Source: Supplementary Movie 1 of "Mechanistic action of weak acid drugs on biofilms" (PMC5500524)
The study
The authors grow biofilms of a mucoid, alginate-overproducing Pseudomonas aeruginosa mucA strain (tagged with eGFP) for 2 days in a flow cell fed with 10% LB, and test how the weak acids N-acetyl-L-cysteine (NAC) and acetic acid act on the bacteria and on the surrounding matrix at different pH.

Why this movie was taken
It gives a close view of the edge of one microcolony after treatment with 10 mg/ml NAC (acidic, about pH 2.5; 15 min in the paper's standard protocol), once medium near pH 7 is returned. Red is propidium iodide, which stains nucleic acid of dead cells; the grey background appears to be transmitted light. Flow is to the left. The inset at top right shows the whole microcolony, with a yellow box marking the enlarged region. Confocal imaging; scale bar 20 µm. The printed clock runs from 0 to 8 min 43 s over 120 frames, about 4.4 s apart; how its zero relates to the change of medium is not stated.

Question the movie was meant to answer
After NAC treatment and return to near-neutral pH, what do the microcolony edge and the bacteria there do over time, if anything?

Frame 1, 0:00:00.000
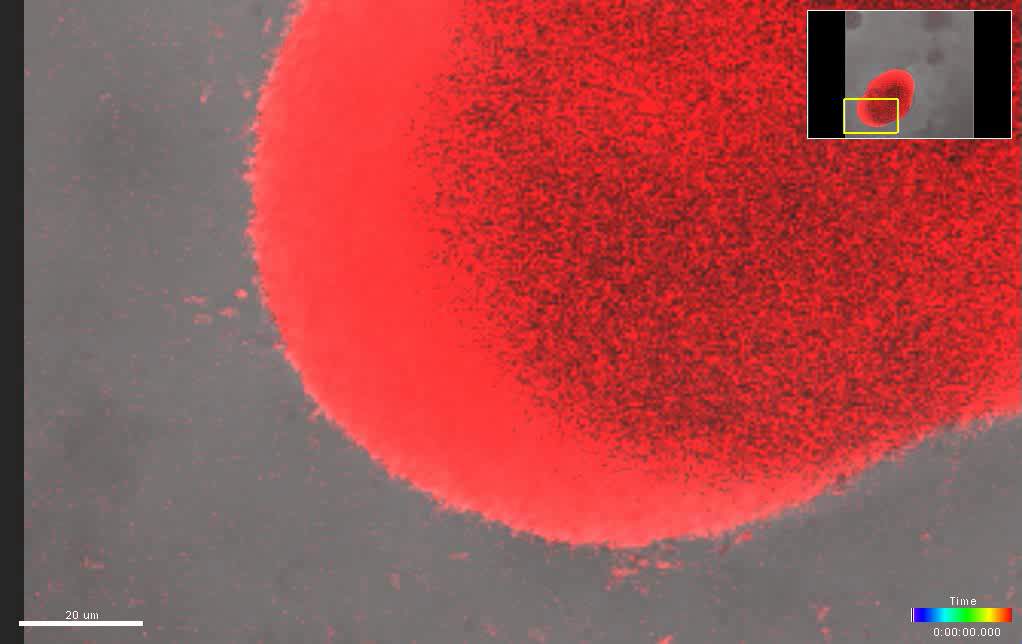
The system is a microcolony of mucoid *P. aeruginosa*, whose cells live embedded in a matrix they secrete. The mucA mutation releases the brake on alginate synthesis, so this polyanion dominates the gel. Near neutral pH, alginate's carboxylates are charged, repel one another and hold water and counterions. Near pH 2.5 most become protonated, so the gel should lose charge and tend to contract. Undissociated NAC can also cross bacterial membranes and release protons in the cytoplasm, which can kill cells. Returning pH 7 medium tests what acid and drug have done to both parts: whether the matrix holds, swells or disperses, and whether the bacteria stay in place.

At clock zero the colony is still a cohesive body with a smoothly curved, sharply bounded edge. Propidium iodide staining is intense and continuous in a peripheral band, roughly 30 µm deep on the downstream side and thinner along the lower flank, so membranes there are probably widely compromised. The interior stains more weakly and patchily. That could mean fewer dead cells, but limited dye penetration or weaker signal from depth would look similar, and its grain does not resolve individual bacteria. Only sparse stained cells or debris lie outside, so no large-scale shedding is evident yet.

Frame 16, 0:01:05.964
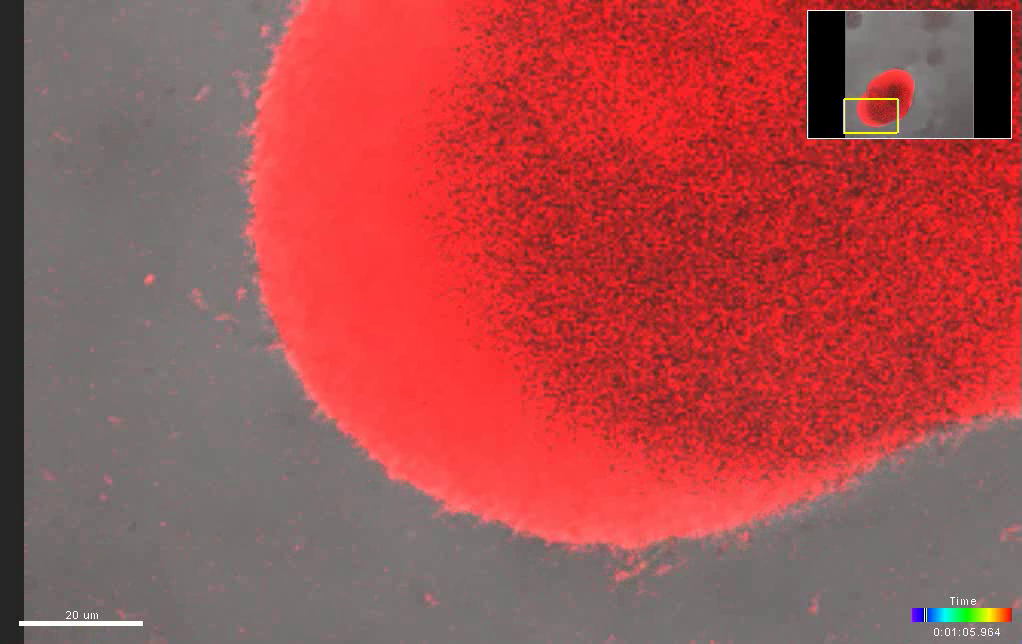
The microcolony holds together through this first minute, but its outline is already creeping outward. Averaged along the whole visible border, the edge lies 0.1–0.2 µm farther out than at clock zero, a shift far below its own roughness and too small to see in any one place. The direction fits alginate regaining charge, drawing in water and expanding, though so small a step proves little alone. The peripheral band of propidium iodide-stained, probably dead bacteria stays embedded, since dead cells need no activity to remain where the surrounding polymer traps them.

Small ions diffuse across tens of micrometres in seconds, although alginate's carboxylates would buffer and slow the change. A gel this large also swells slowly, because the network must move through the water it takes up. A slow advance therefore does not mean that neutral medium has yet to arrive.

Outside, some stained cells or debris come and go, as expected of loosely held material in flow, while a small cluster just below the lower edge persists, probably tethered. The interior's grain changes at random between frames, so it reads as detector noise rather than bacterial movement.

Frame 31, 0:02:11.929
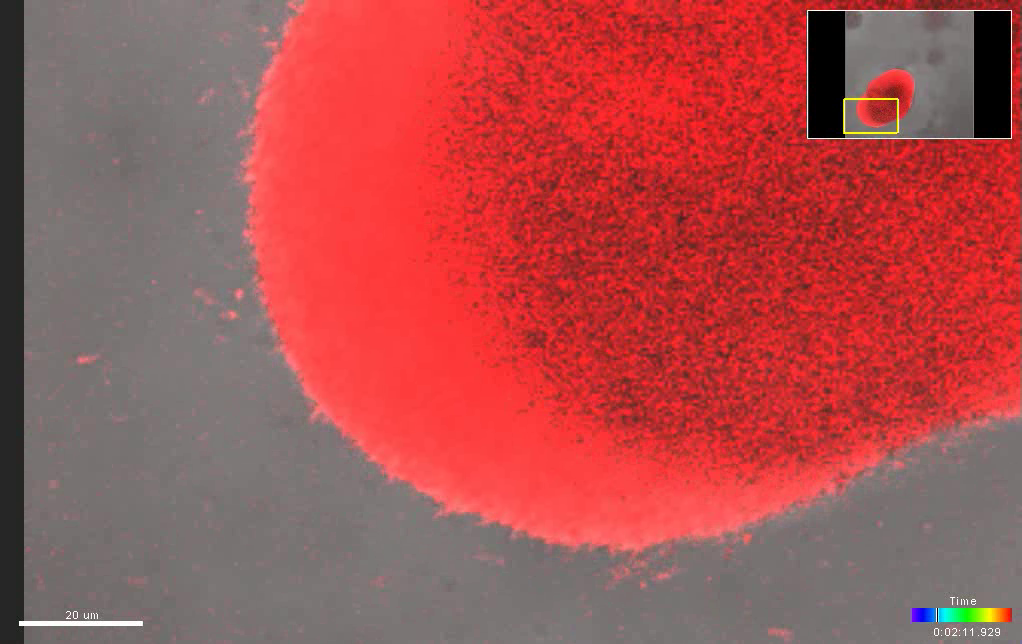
The microcolony is slowly swelling rather than standing still. Its edge now lies about 0.3 µm outside its starting line, and it has moved outward on the downstream side and along the lower flank alike. Movement across the flow as well as with it argues against simple dragging and fits a gel expanding in all directions. The propidium iodide-rich rim moves as one piece, so its dead cells remain held. If the returned medium were quickly dissolving the alginate, the outermost cells should peel away first and the edge should fray or retreat; neither is visible.

A loose patch of stained bodies below the lower flank and a group of three off the downstream edge keep their places relative to the border, so they are probably held by thin, unstained matrix. Twice a stained body appears just downstream of the lower patch and drifts off along the flank. Each may have come loose from the patch or only passed behind it.

Neutral medium has therefore probably reached the outer gel, although the time of its arrival is unknown. The stain cannot report whether the deeper cells survive.

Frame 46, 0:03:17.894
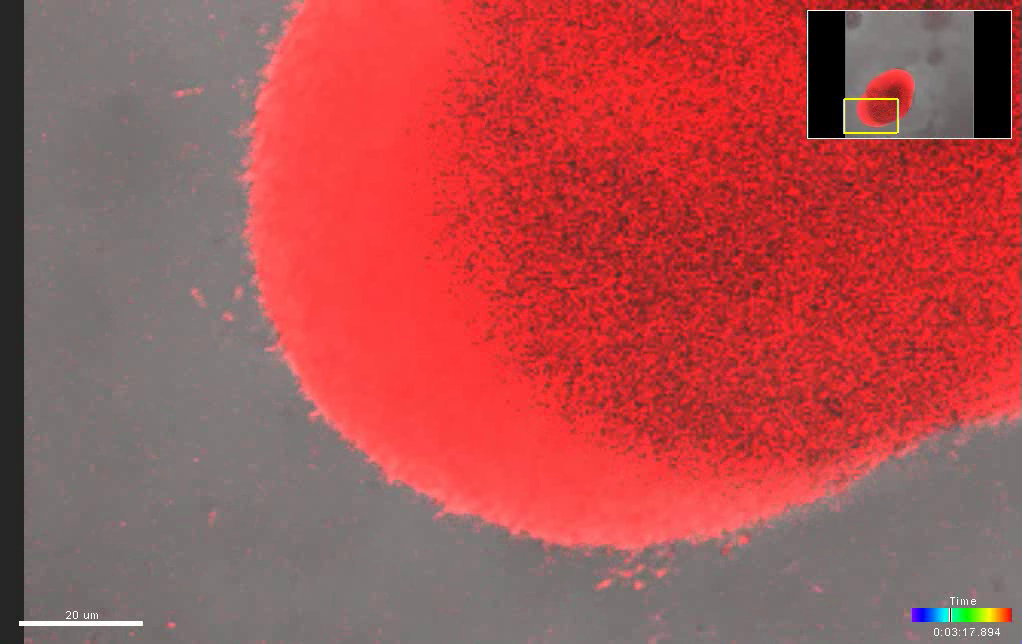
The microcolony goes on swelling evenly: its border now lies about 0.5 µm beyond its starting line, after advancing at a steady 0.13–0.15 µm per minute. The fine roughness travels outward with it, so individual tufts of stained cells keep their places along the edge and no layer peels away. After more than three minutes the matrix still carries the load of the flow, although many of the rim's bacteria are probably dead. That fits a network whose cohesion comes from polymer entanglement and crosslinks rather than from living cells, although the frames cannot show which bonds hold it.

The small group below the lower flank appears as separate bodies about 2 µm long, the size of single bacteria or pairs. They jiggle and rearrange slightly but stay 3–4 µm outside the edge as it advances. They are probably stained, dead cells on a loose tether that is itself attached to the swelling gel, free to wobble but not to leave. Farther out, an elongated stained body, perhaps a short chain of cells, lies along the flow about 8 µm off the downstream border. It has stayed there since the start, so something is holding it too. All this looks like passive motion in flow, not swimming.

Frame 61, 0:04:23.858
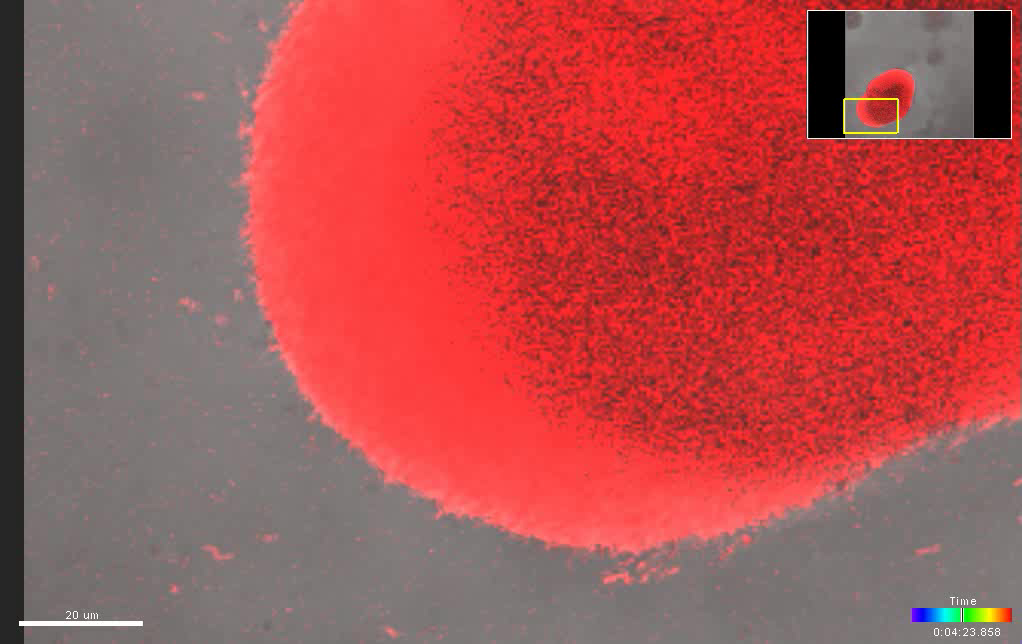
The microcolony remains cohesive past four minutes while its gel keeps expanding. The border lies 0.6–0.7 µm beyond its starting line, having moved downstream on the downstream side and directly away from the colony along the lower flank. No stained layer lifts off, so the alginate network is swelling without coming apart.

The boundary between the intensely stained rim and the weaker interior gives no sign of a spreading front of death. It shifts slightly inward, but the whole picture is brightening by a few percent, transmitted light included, and that would move the boundary about as much. Membrane damage and staining at this depth were therefore probably largely complete before the movie began, or the boundary is set by optical depth. The rim is too bright to reveal further staining within it.

The bodies below the lower flank bunch slightly closer together, and the outer members of the group off the downstream edge shift outward by about a micrometre. The body nearest the border moves out at almost the border's own pace, as expected if it sits in thin matrix joined to the colony. Other stained bodies outside appear and vanish without building up, so they give no sign of sustained shedding.

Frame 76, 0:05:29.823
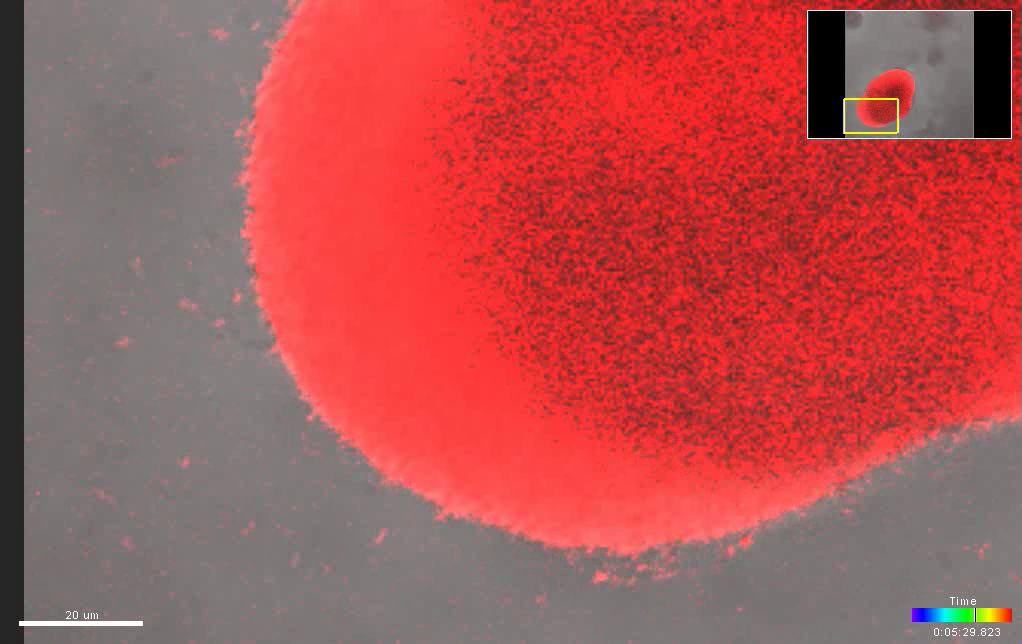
The microcolony's outer surroundings lose a stained body in this interval. The elongated body, probably a short chain of dead cells, that had stayed about 8 µm off the downstream border since the start begins to slide away at about 4:30. It creeps at first by roughly 0.2 µm per second, then speeds up to about 0.8 µm per second, and is gone about 17 µm farther downstream by 5:25. This slow start fits a cell pulled free of thin matrix or a sticking point on the glass by the flow; it shows no sign of swimming.

The main gel holds together and continues to swell, its border now 0.8–0.9 µm beyond the starting line. The propidium iodide-rich rim moves outward with it, so the matrix behaves as a linked network taking up water, while only material outside the stained edge comes loose.

On the lower flank, toward the upstream side, the stained band looks slightly more continuous than at the start. The transmitted light brightens by a similar few percent, so this does not establish further cell death. The loose group below the colony rearranges into a more scattered patch but remains a few micrometres outside the advancing edge, and the group off the downstream side persists.

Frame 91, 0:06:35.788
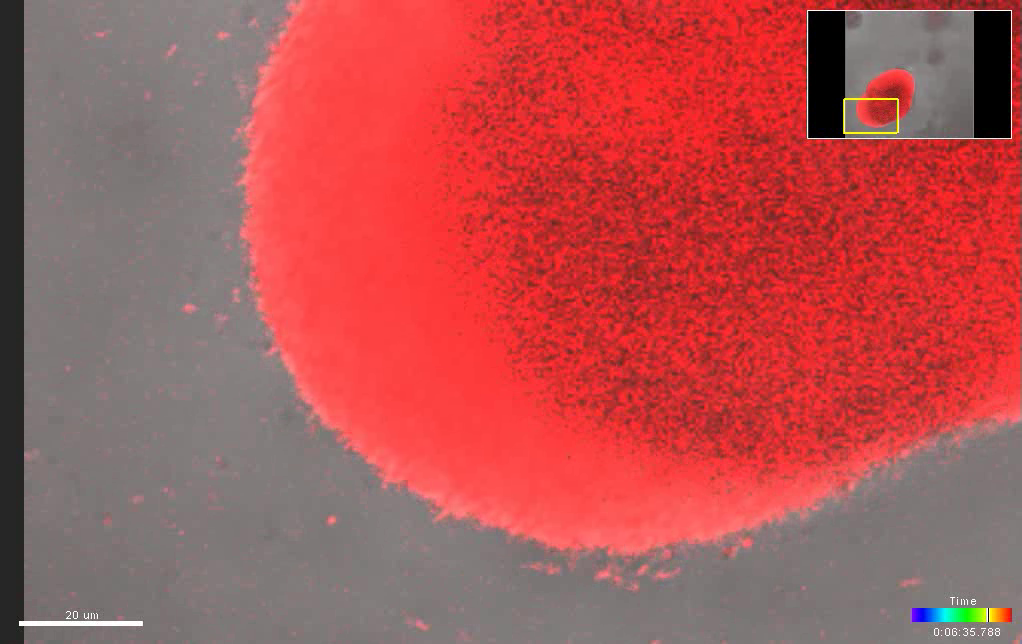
The microcolony now appears to shed cells at its surface. From about 5:50 a stained chain some 7 µm long, the length of a few bacteria end to end, leans out of the lower border just downstream of the loose patch. Its inner end stays at the edge and its free end points downstream for about 40 seconds. By 6:36 the chain lies clear of the border, parallel to the flow. The likeliest reading is that dead cells are being drawn out of a gel whose outermost mesh has loosened, then pulled free by the flow. A passing chain that briefly caught on the edge would look similar, although its gradual emergence makes that less likely.

The colony as a whole continues to expand, its border now about 1 µm beyond the starting line, and the propidium iodide-rich rim stays continuous. Swelling and this small loss therefore go together, with no collapse of the network. The slightly fuller staining on the lower flank still follows the general brightening of the picture, so it does not show new membrane failure.

The main loose patch stays beside the edge, as does the group of three off the downstream border. A small stained clump farther out appears and is gone within seconds, so untethered material is swept away.

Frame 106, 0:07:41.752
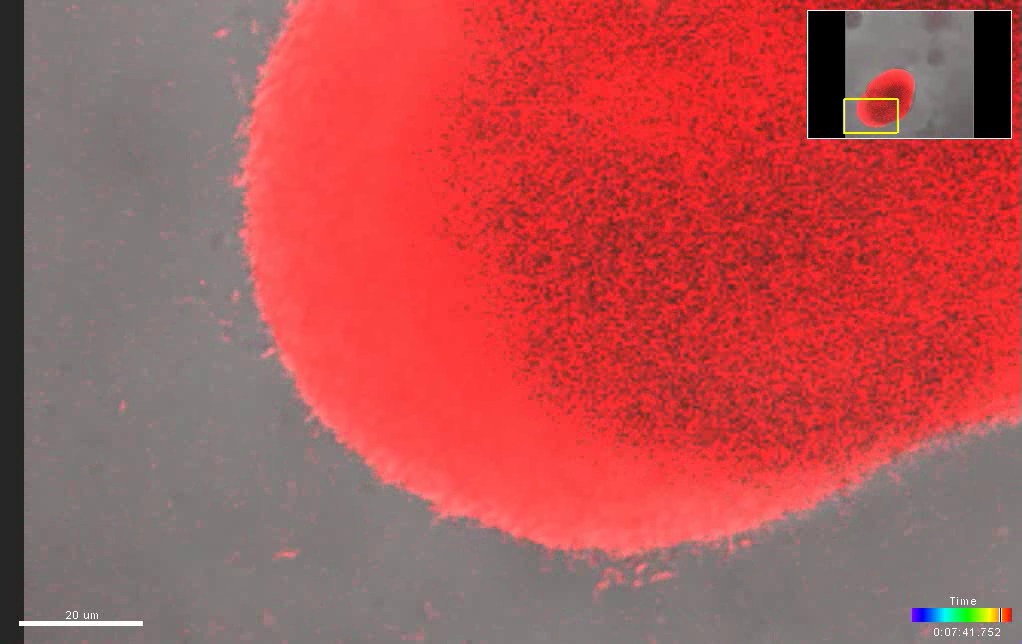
The chain that left the lower border is carried off downstream. It tumbles along the flank, covering about 40 µm in under half a minute, or roughly 1.6 µm per second, and has left the colony's side by about 7:05. Its changing angle shows a body turning in the current rather than one still held by a strand. Material at the surface can therefore escape, but only in small pieces: the main patch of loose bodies below the colony stays in place, and no layer follows the chain.

The gel goes on swelling at an almost unchanged pace, and its border lies 1.1–1.2 µm beyond the starting line. The stained tufts that project from the downstream border have been there since the beginning and ride outward with it, so they are cells anchored in the gel surface rather than new signs of loosening.

The steady advance says little about survivors. *P. aeruginosa* typically needs tens of minutes or more to divide, and growth after such a treatment is likely to be slower still. Swelling of the matrix therefore explains an expansion already under way from the start better than growth does, but propidium iodide cannot exclude living cells deeper inside.

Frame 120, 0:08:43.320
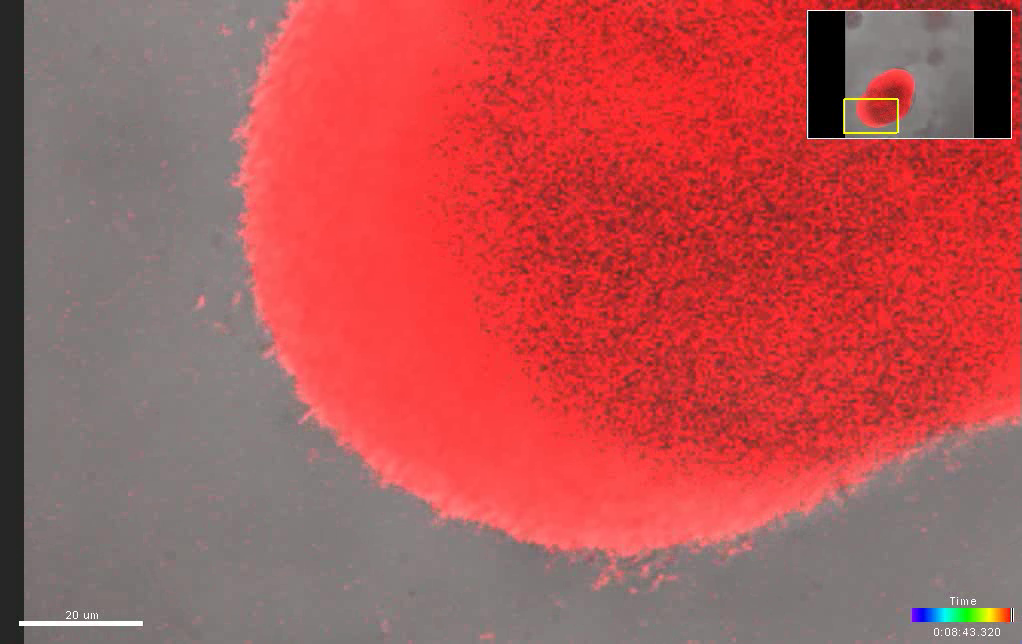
The microcolony ends the movie intact but larger. Its border lies about 1.2–1.3 µm beyond where it began, all along the visible outline, and the visible part of the colony covers about 2% more area. The pace, close to 0.15 µm per minute, hardly changed, so the gel had not reached its new size when recording stopped. This is what recharged alginate taking up water should do, and the matrix does it without dissolving although its rim cells are probably dead. A slow change of focus through a domed colony could also widen the outline, though the loose bodies do not progressively blur.

The surface itself is hardly rougher than at the start. The tufts on the downstream border are old ones carried outward, and they wobble without coming off in this last minute. Bodies in the patch below the colony come close to bridging the gap to the edge, but the patch as a whole keeps its distance of 3–4 µm.

Off the downstream edge the same group of three bodies persists, now brighter or dimmer as each moves in and out of focus. The innermost has moved outward almost as far as the border. Thin matrix too sparse in cells to be seen probably joins them to the colony. Survival deeper inside remains untested.

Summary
This mucoid *P. aeruginosa* microcolony is a gel of secreted polymer, chiefly alginate, that holds bacteria against flow. Acid protonates alginate and shrinks its charge repulsion, which makes synthetic alginate gels contract below about pH 3.7 (PMC10049665); neutral medium should reverse that and favour swelling. At 0:00 propidium iodide already fills the outer rim, so most bacteria there are probably dead, although in other biofilms the dye also marks extracellular nucleic acid and can overcount dead cells (PMC6482146).

The colony stays cohesive and swells throughout. Its border moves outward at a nearly constant 0.15 µm per minute: about 0.3 µm by 2:12, 0.6–0.7 µm by 4:24, 1 µm by 6:36 and 1.2–1.3 µm by 8:43. The downstream side moves downstream while the lower flank moves across the flow, which whole-field drift or sagging in the flow would not produce. Rim cells and surface tufts ride outward in place. Small losses accompany the swelling. An elongated body held off the downstream border slides away between about 4:30 and 5:25, and a chain about 7 µm long leans out of the lower border from about 5:50, comes free by 6:36 and is carried off.

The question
The movie answers this largely. After the return to near-neutral pH, the edge expands slowly and evenly, best seen by comparing 0:00 with 8:43, and does not dissolve. Most stained bacteria stay embedded, but a few leave passively, as the chain does between 5:50 and 7:05. This agrees with the authors' legend, which says that dead bacteria diffuse out as microcolonies swell, but stained material far from the colony does not build up, so bulk dispersal is not seen here. A slow focus change through a domed colony could add to the apparent growth. The movie lacks an untreated control, a known medium-change time and a visible eGFP signal, so it cannot prove that pH is the cause or show whether deep cells survive.

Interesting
First, the swelling has no visible lag and no plateau within nine minutes. Ions should cross the rim far faster, so movement of polymer through water, or slow loss of bound protons, may set the pace. Confidence in the steady advance is high, in its cause low; a pH-sensitive dye and beads in the gel, imaged through the medium change, would test it.

Second, loose bodies 3–4 µm outside the stained border move outward almost as far as the border does, as if they sat in the same gel. A thin, cell-poor layer of matrix may extend beyond the stained edge. Confidence is moderate for attachment, low for composition; an alginate or extracellular DNA label, with alginate lyase or DNase, would test it.

Third, the intensely stained rim is much thicker downstream than on the lower flank, and its inner boundary shifts no more than the general brightening of the picture would explain. The asymmetry could reflect cell density, dye access or colony height rather than a front of death. Confidence in the asymmetry is high, in any cause low; z-stacks, unsaturated imaging and reversed flow would separate these.

